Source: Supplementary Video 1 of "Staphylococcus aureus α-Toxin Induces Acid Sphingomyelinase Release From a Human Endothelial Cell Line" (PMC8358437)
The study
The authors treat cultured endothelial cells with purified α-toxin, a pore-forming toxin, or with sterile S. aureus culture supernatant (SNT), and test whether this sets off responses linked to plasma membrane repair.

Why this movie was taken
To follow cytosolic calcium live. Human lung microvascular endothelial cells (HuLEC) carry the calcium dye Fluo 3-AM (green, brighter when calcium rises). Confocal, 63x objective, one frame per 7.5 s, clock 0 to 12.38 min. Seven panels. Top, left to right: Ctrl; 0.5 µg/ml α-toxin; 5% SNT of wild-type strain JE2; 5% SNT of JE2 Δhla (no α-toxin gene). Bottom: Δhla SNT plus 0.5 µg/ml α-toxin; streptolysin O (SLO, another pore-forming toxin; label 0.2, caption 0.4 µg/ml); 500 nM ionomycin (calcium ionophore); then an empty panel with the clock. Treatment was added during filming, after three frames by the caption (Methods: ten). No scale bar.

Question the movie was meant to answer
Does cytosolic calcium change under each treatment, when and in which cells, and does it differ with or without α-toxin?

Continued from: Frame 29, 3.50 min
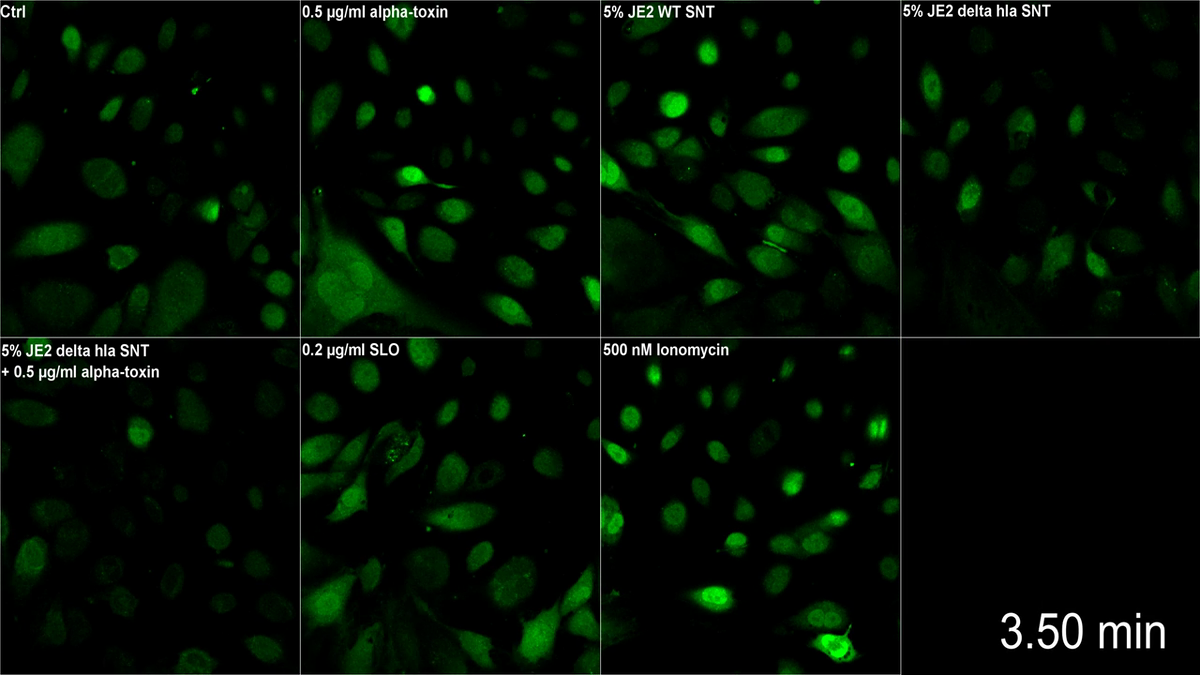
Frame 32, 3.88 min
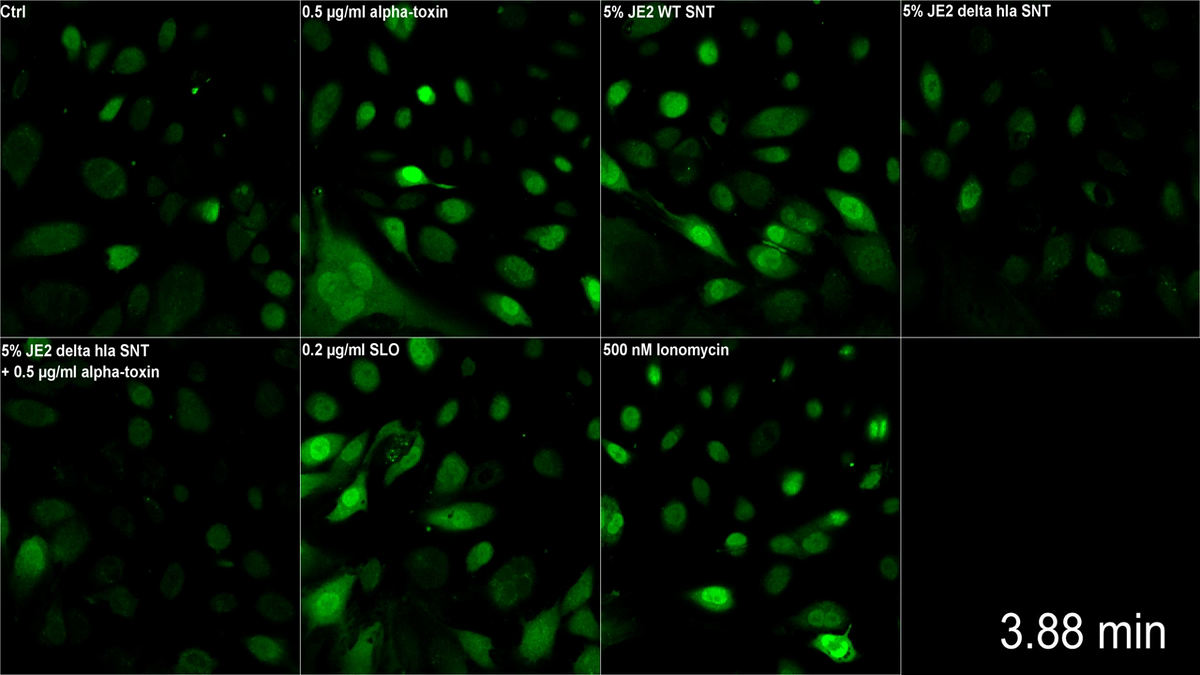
The SLO cells are renewing their calcium rise as a local group. Between 3.62 and 3.75 min, adjoining cells near the one with puncta brighten together, nuclei included, and hold to 3.88. Such synchrony among neighbours suggests ER release spread by gap junctions or ATP, although a new burst of pores is possible. Meanwhile some lower-edge cells that brightened earlier fade, so some SLO-treated cells can still lower calcium, unless they are losing dye.

The α-toxin cells keep climbing together. Nearly all now stand well above their own start, a third gain a quarter or more within this interval, none fall back, and the large multinucleate cell's nuclei brighten further. The flashes of the first minute have given way to a smooth rise, as expected if a steady influx rather than repeated ER release now sets their calcium. With Δhla supernatant plus toxin, the flaring cell falls by 3.62, but a cell near the edge climbs and stays up, and another brightens by 3.88, so the add-back remains patchy.

In wild-type supernatant, the apposed pair's upper cell and a spindle-shaped neighbour rise by 3.88, while Δhla-supernatant cells keep dimming. A small control cell flares at 3.62 and eases, as larger ones fade. Ionomycin cells hold.

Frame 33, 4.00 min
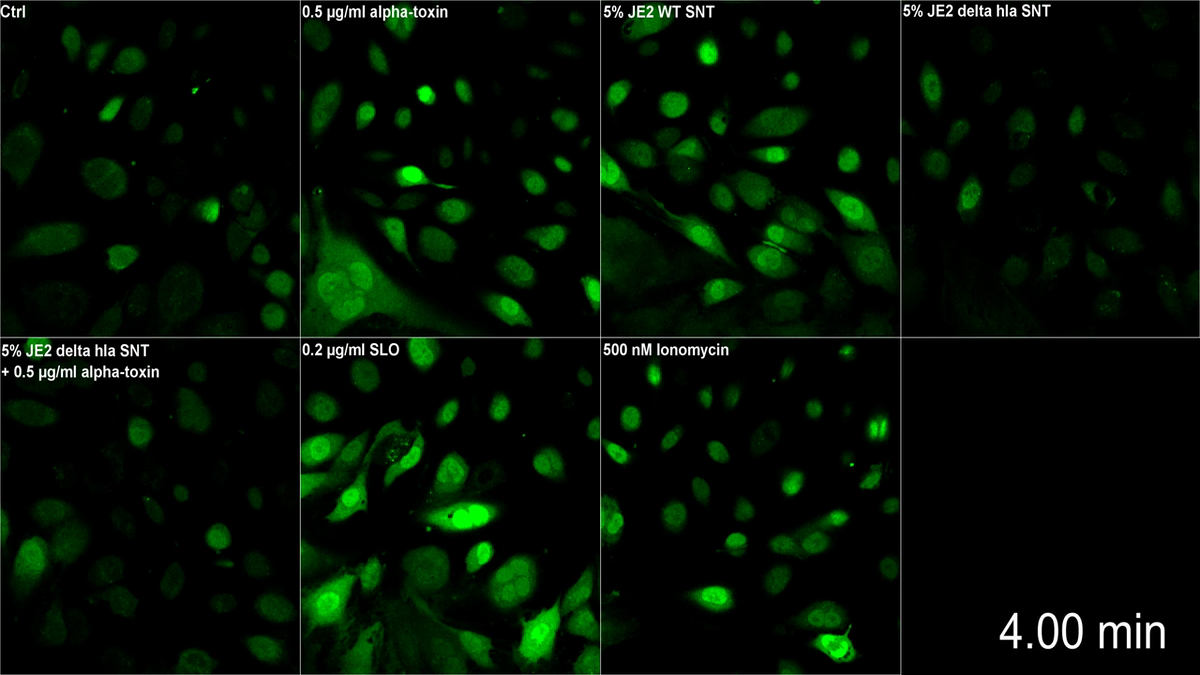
The second SLO calcium rise is now spreading to cells below and beside the group that led it. Within 7.5 s the spindle-shaped cell's two nuclei flare, a dim multinucleate cell fills with its nuclei standing out, and a faint round cell, a cell farther to the side and several lower-edge cells brighten. The first group near the cell with puncta holds or eases slightly. This sequence suits a calcium wave carried by ATP or gap junctions and fed by ER release, though pores opening in several cells at once could look similar. Lower-edge cells that had faded brighten again, so they kept working dye and their earlier fall was probably real calcium clearance. The dark-nucleus cell still does not respond.

Wild-type supernatant cells also begin to climb again as a population: about two in five brighten by a quarter or more in this one interval and none fall. α-Toxin-only cells hold their high, shared level. With Δhla supernatant plus toxin, two separate round cells rise while one near the lower edge fades, so that response remains patchy. Ionomycin cells hold steady, and Δhla-supernatant cells stay dim.

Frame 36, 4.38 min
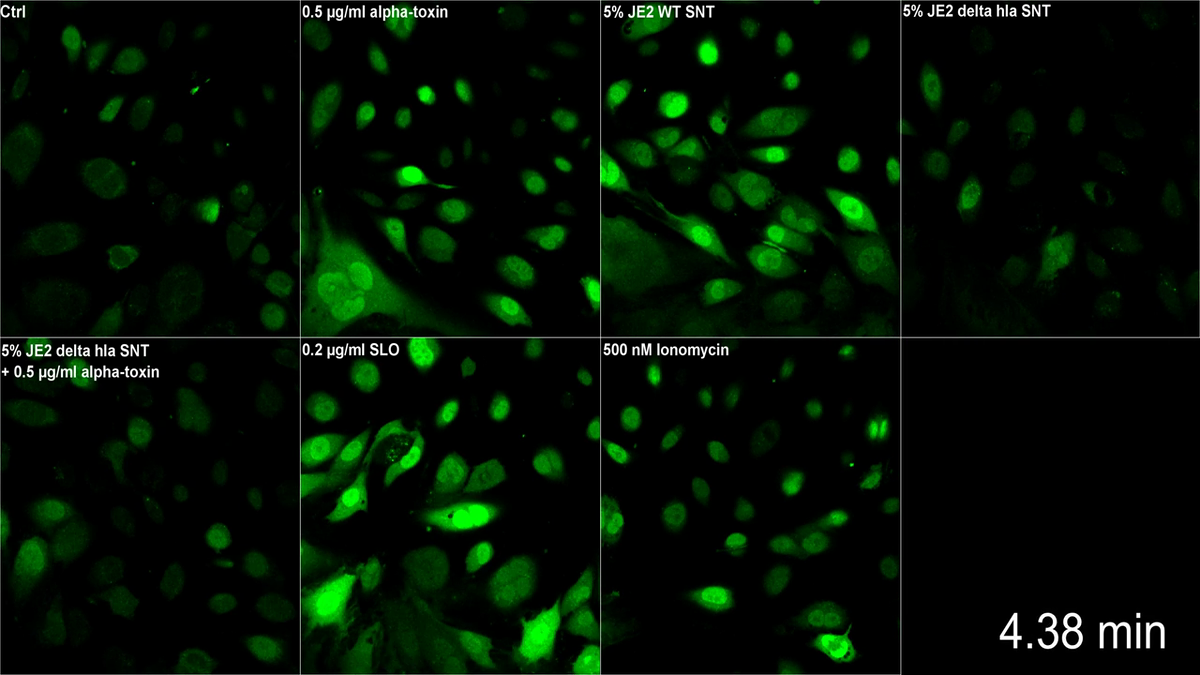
The SLO-driven calcium wave has now reached the dark-nucleus cell. Between 4.00 and 4.12 min its cytoplasm fills to its angular border and stays lit, while its nucleus remains comparatively dim. This cell clearly kept usable dye, so its long silence more likely meant low calcium. It brightens just after its neighbours, which fits relayed ER release, though late pore formation could look the same. The SLO field as a whole is near its second peak: the multinucleate cell fades by 4.12 but far more cells gain than lose, the two-nuclei spindle cell stays high and two large edge cells climb further, perhaps because their leaks outpace pumping.

The α-toxin cells are also at their crest, with nearly every cell raised, typically to more than three times its start, and almost no flashing. The wild-type supernatant cells follow them: over half brighten further, the large spread cell included, hardly any reverse, and all now exceed their start. A smooth, shared climb in the two toxin-containing fields, against one single responder in Δhla supernatant alone from 4.25, increasingly points to α-toxin-driven influx. The add-back remains patchy, however, so the toxin alone does not fix the timing. Control cells are mostly dim and ionomycin cells hold.

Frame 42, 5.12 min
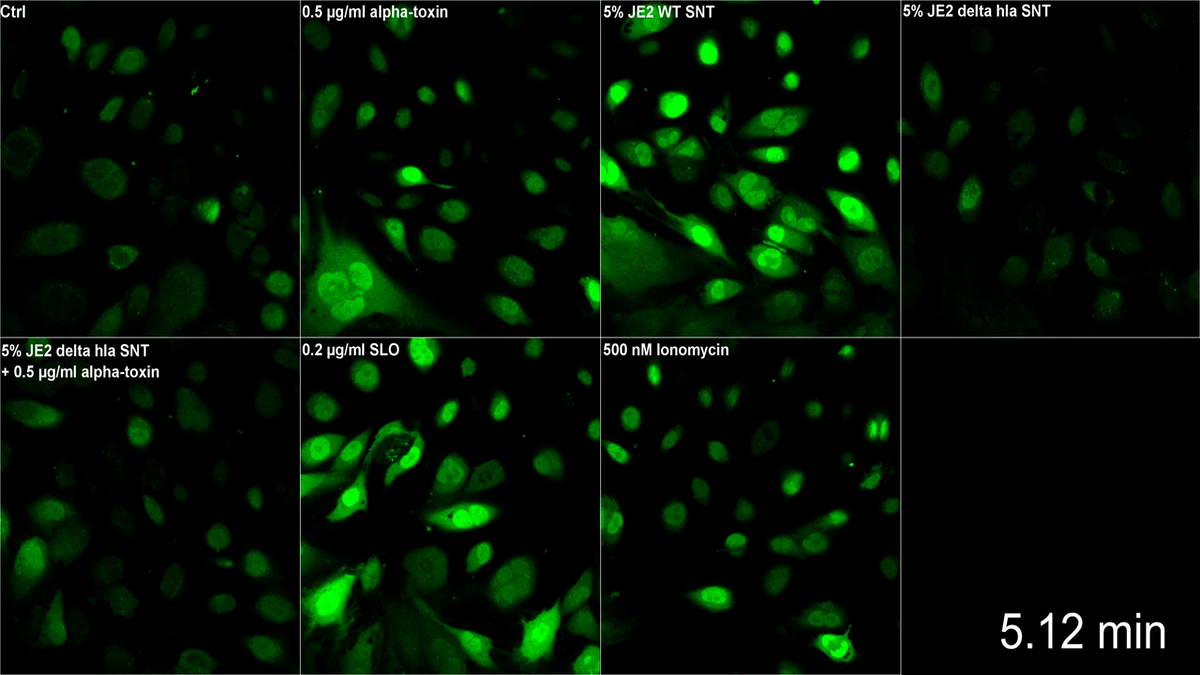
The endothelial cells in wild-type supernatant are now raised as a whole population. Nearly two thirds climb further by 5.12 min, including the large spread cell and dim cells near the top edge, none recover, and the earlier flashing has all but stopped. Such smooth stacking suits influx that pumps cannot match. By contrast, the Δhla-supernatant cell that rose at 4.25 min has largely recovered, and only brief, scattered rises continue there.

The α-toxin-only cells have passed their peak: about two thirds have lost a fifth or more of their signal since 4.38 min, while the large multinucleate cell is still near its crest. They decline smoothly, without the flicker of control cells, so a shared change in influx or clearance is likelier than many separate ER events ending. The same kind of rise in wild-type supernatant, about a minute later, fits the toxin acting more slowly or at a different dose there. The add-back cells still take turns: one small oval cell flares at 4.50 and fades, while others rise by 5.12. A control cell also flares at 4.50 and clears within about 25 s, a useful reference for intact membranes.

The SLO cells largely hold near their second peak, although the dark-nucleus cell dims again, so its rise was transient. A lower-edge spindle cell brightens late. Ionomycin cells hold.

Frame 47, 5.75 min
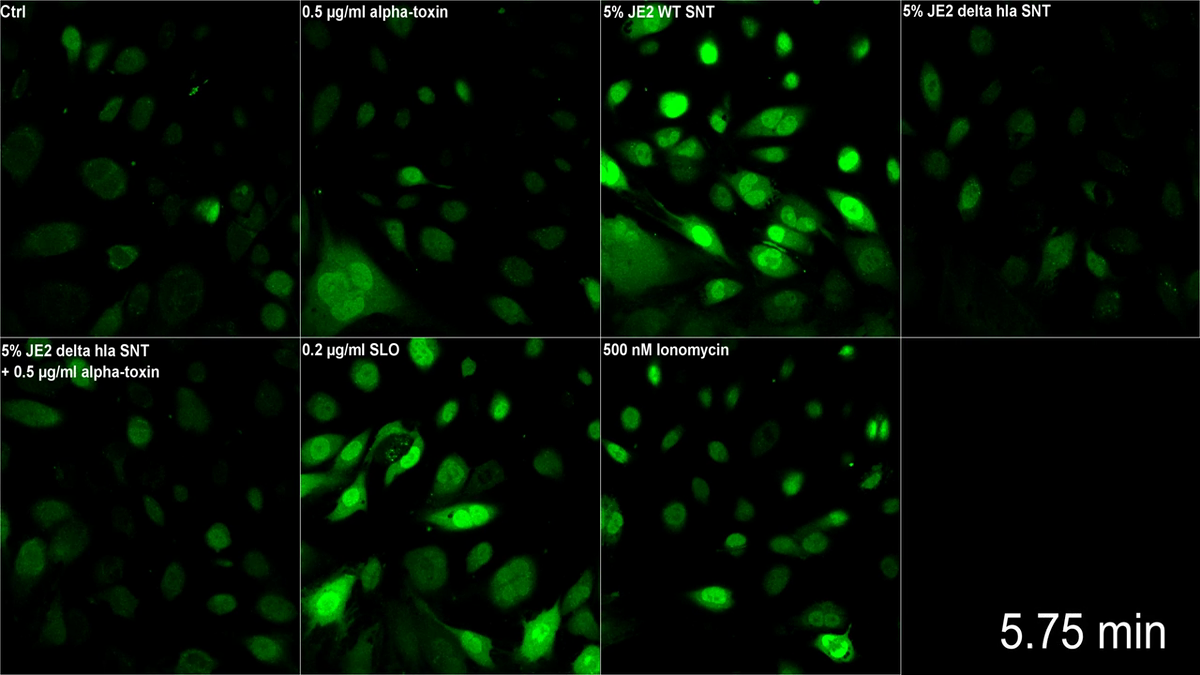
The cells given α-toxin alone lose their calcium signal together. Every measurable cell falls, typically to less than half of its 5.12 min level, and the large multinucleate cell now follows, its nuclei included. A bright extracellular speck in the same field keeps its intensity, so a focus loss is unlikely. A shared fall after a shared rise suggests that influx shrank or pumping caught up across the whole field, through pore closure, removal or repair. Dye escape is a weaker alternative, because in other cells dyes of similar size stayed inside at sublethal toxin doses (PMC5198559).

Wild-type supernatant cells are at their peak, commonly more than four times their start, with the large spread cell filled. No cell gains further and a compact cell and an elongated one fade, so entry and clearance are near balance.

Brief signalling continues elsewhere. A small control cell flares at 5.25 and settles by 5.50, while a small add-back cell flares at 5.25 and falls within 7.5 s, too brief for a lasting leak. About half of the add-back cells dim. Two neighbouring Δhla-supernatant cells rise in sequence, the larger staying up, again without α-toxin.

Many SLO cells now ease and the dark-nucleus cell dims further; ionomycin cells hold.

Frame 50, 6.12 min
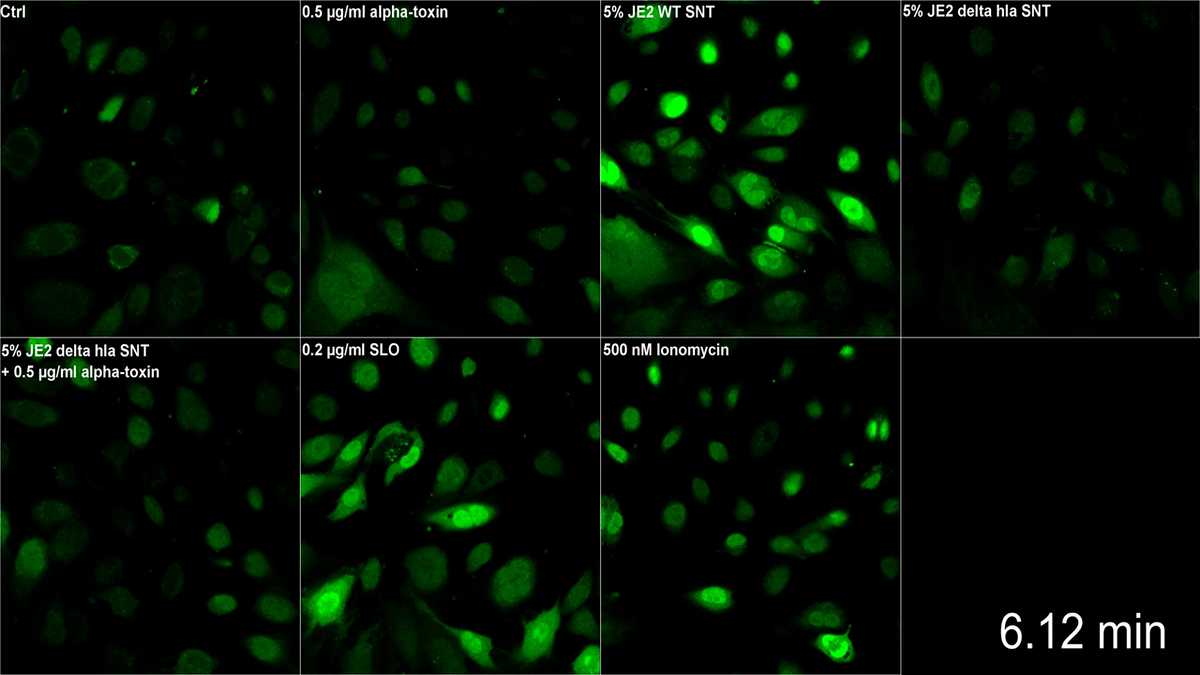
The α-toxin-only cells are completing their recovery. Most small cells have already settled near their starting level, whereas the large multinucleate cell lags behind, losing over a third of its signal from 5.75 to 6.12 min as its nuclei lose contrast with the cytoplasm. A cell that took on calcium later also clears it later, which suits its own balance of leak, volume and pumping rather than a focus shift. Strikingly, none of these cells has resumed flashing.

The wild-type supernatant cells now start the same descent. Almost half lose a fifth or more of their signal in this interval and none gain, although most remain high, including the large spread cell. Their rise and turn follow those of toxin alone by about a minute.

Reversible signalling persists elsewhere. An elongated control cell brightens by 5.88 and stays up, while a round one drops abruptly at 6.00. One add-back cell flares at 5.88 and then eases as others change little. With Δhla supernatant, an upper oval cell rises by 5.88 and holds, while the smaller of the recent responding pair fades.

More than a third of SLO cells dim further; ionomycin cells hold.

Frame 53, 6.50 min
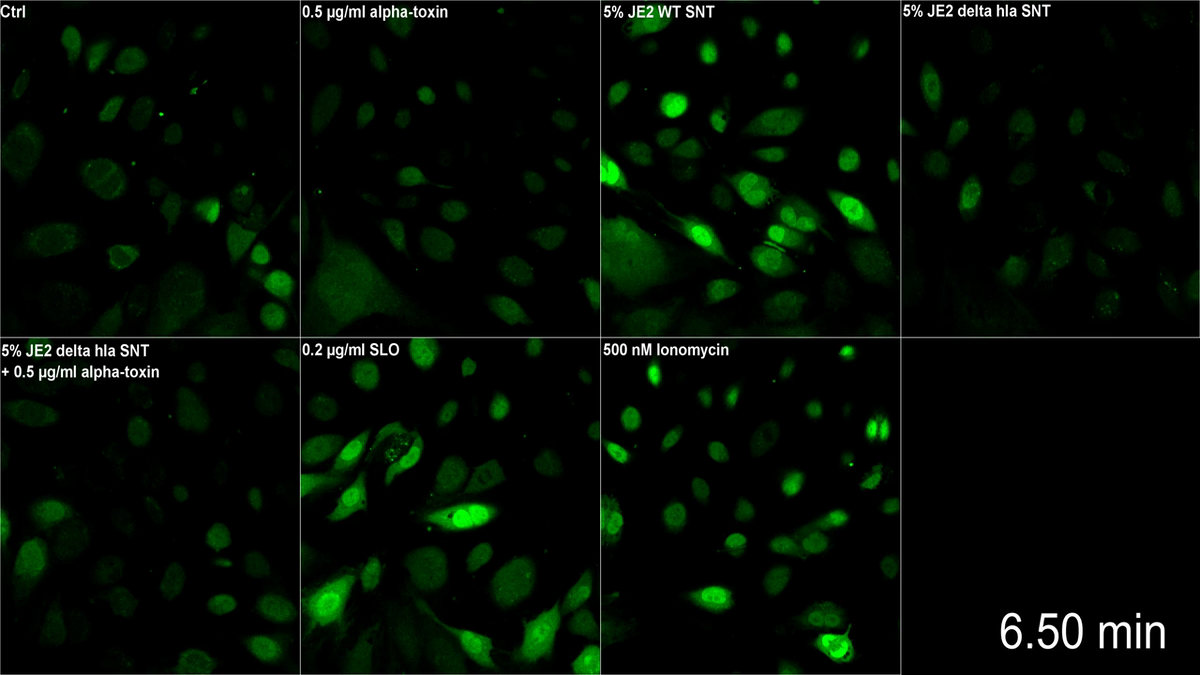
Untreated endothelial cells are sharing a local calcium signal. Between 6.25 and 6.38 min, a triangular control cell flares from near darkness as three round neighbours brighten and an adjoining edge cell faintly fills. By 6.50 the triangular cell has partly fallen, while the round cells stay raised. Such near-synchrony suits ER release relayed by gap junctions or ATP, and shows that clustered rises do not require a toxin. The elongated control cell that had stayed up at 6.12 eases by 6.25, so its rise was transient too.

The wild-type supernatant cells keep losing their shared elevation: about two thirds dim by a fifth or more and none brighten. Unlike the control cells, they descend smoothly, so what ends is a sustained, field-wide influx rather than a string of separate flashes. The α-toxin-only cells now sit near their starting level and show none of the control's flashing; the large multinucleate cell still dims slightly.

The dark-nucleus SLO cell refills to its angular border, modestly, by 6.38-6.50, while about a third of SLO cells dim. A second rise after clearance suggests repeated release or renewed entry, rather than one irreversible leak. The add-back stays patchy as more cells fall than rise, Δhla-supernatant cells change little overall, and ionomycin cells hold.

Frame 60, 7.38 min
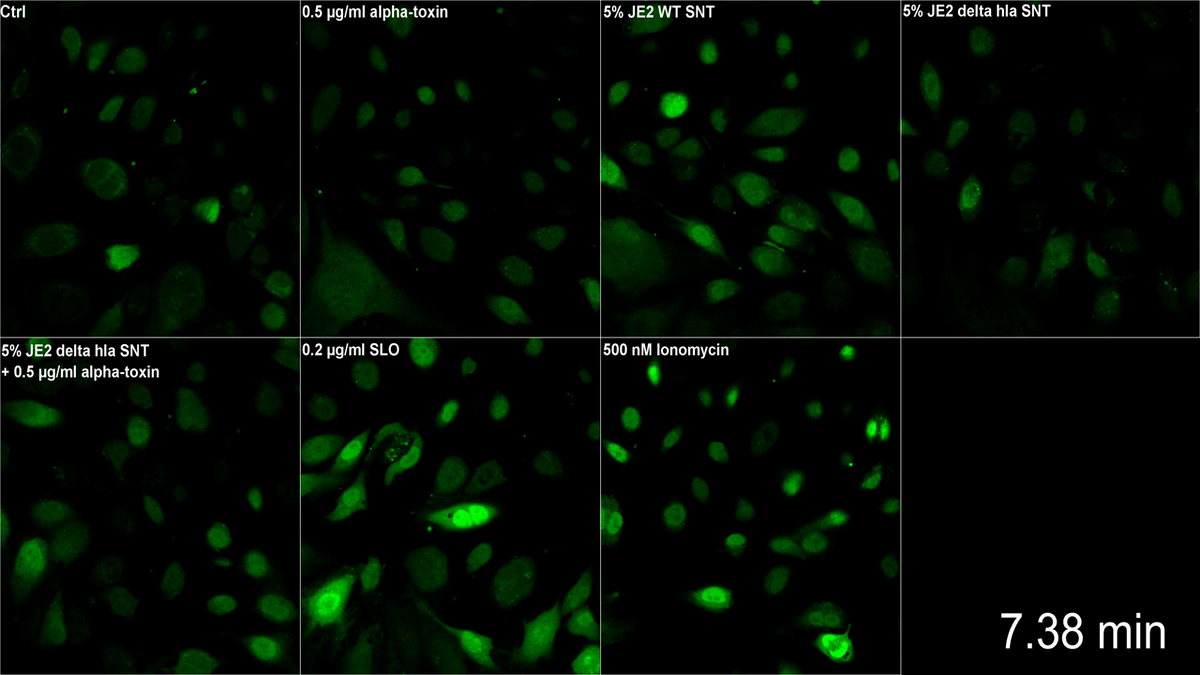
The cells in wild-type supernatant finish losing their shared calcium elevation. The edge cell, spindle-shaped cell, apposed pair and most others dim progressively to about 7.1 min and then level off, still above where they began, while one upper round cell stays bright. The smooth, shared decline suits pumps gaining on a shrinking influx, through repair or channel closure, although some dye loss could contribute. Like the cells given toxin alone, they come out of it without flashing, while control cells flash as often as before. Toxin-exposed cells may therefore have emptied ER stores, run short of ATP, or lost the membrane conditions that trigger release.

The add-back cells move the other way. About half rise in this interval: a large dim cell fills from 6.62 min and stays visible, a round cell rises at 6.75 and only eases, and an upper oval cell brightens by 7.38. A small cell's flare near 7.12 reverses, so transient release continues beside possible early leaks. Two neighbouring Δhla-supernatant cells also rise, again without α-toxin.

The control's clustered signal clears by 7.00, confirming it was reversible, before another compact cell flares at 7.25-7.38. SLO and ionomycin cells mostly hold or ease slightly.

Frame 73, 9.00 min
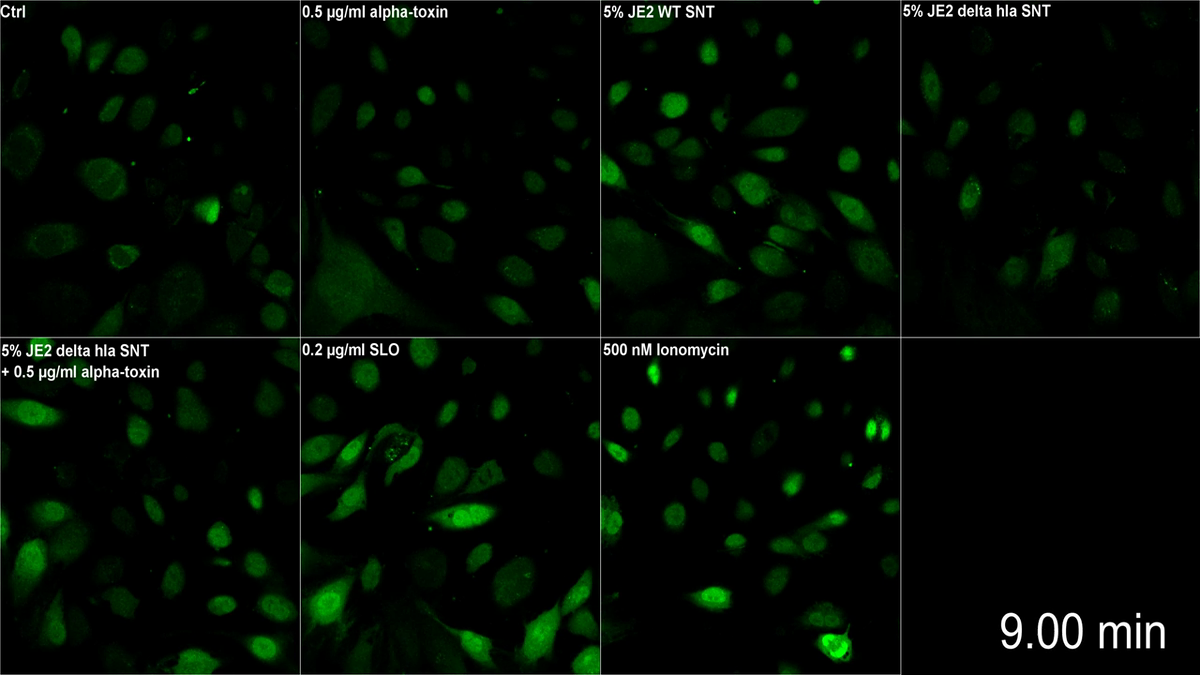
The untreated endothelial cells show that an intact cell can repeat calcium rises. The compact control cell that flared at 7.38 min falls by about 7.75 to a dim rim around a dark nucleus, refills by 8.25 and is dim again by 8.75. This cycle of roughly a minute suits IP3-driven ER release and re-uptake, so repeated rises are not evidence of pores.

The cells given α-toxin alone or wild-type supernatant have no such cycles: after their large shared rise and fall they hold nearly flat, the first near their start and the second still raised. Their silence, with dye still visible, suggests that release from the ER, or the signal that triggers it, has been lost rather than that calcium is merely resting.

The add-back cells continue to gain, nearly half of them rising. One spindle-shaped cell still behaves like the control cell, brightening at 7.62, easing by 8.25 and climbing again by 9.00, so release and a gradual influx probably overlap there.

The brightest SLO cells slowly decline; the two-nuclei spindle cell loses most of its nuclear excess, through calcium clearance or dye escape. Ionomycin cells ease slightly and, like the toxin groups, do not flash. In Δhla supernatant, one oval cell brightens as others fade, so reversible, toxin-independent signalling continues.

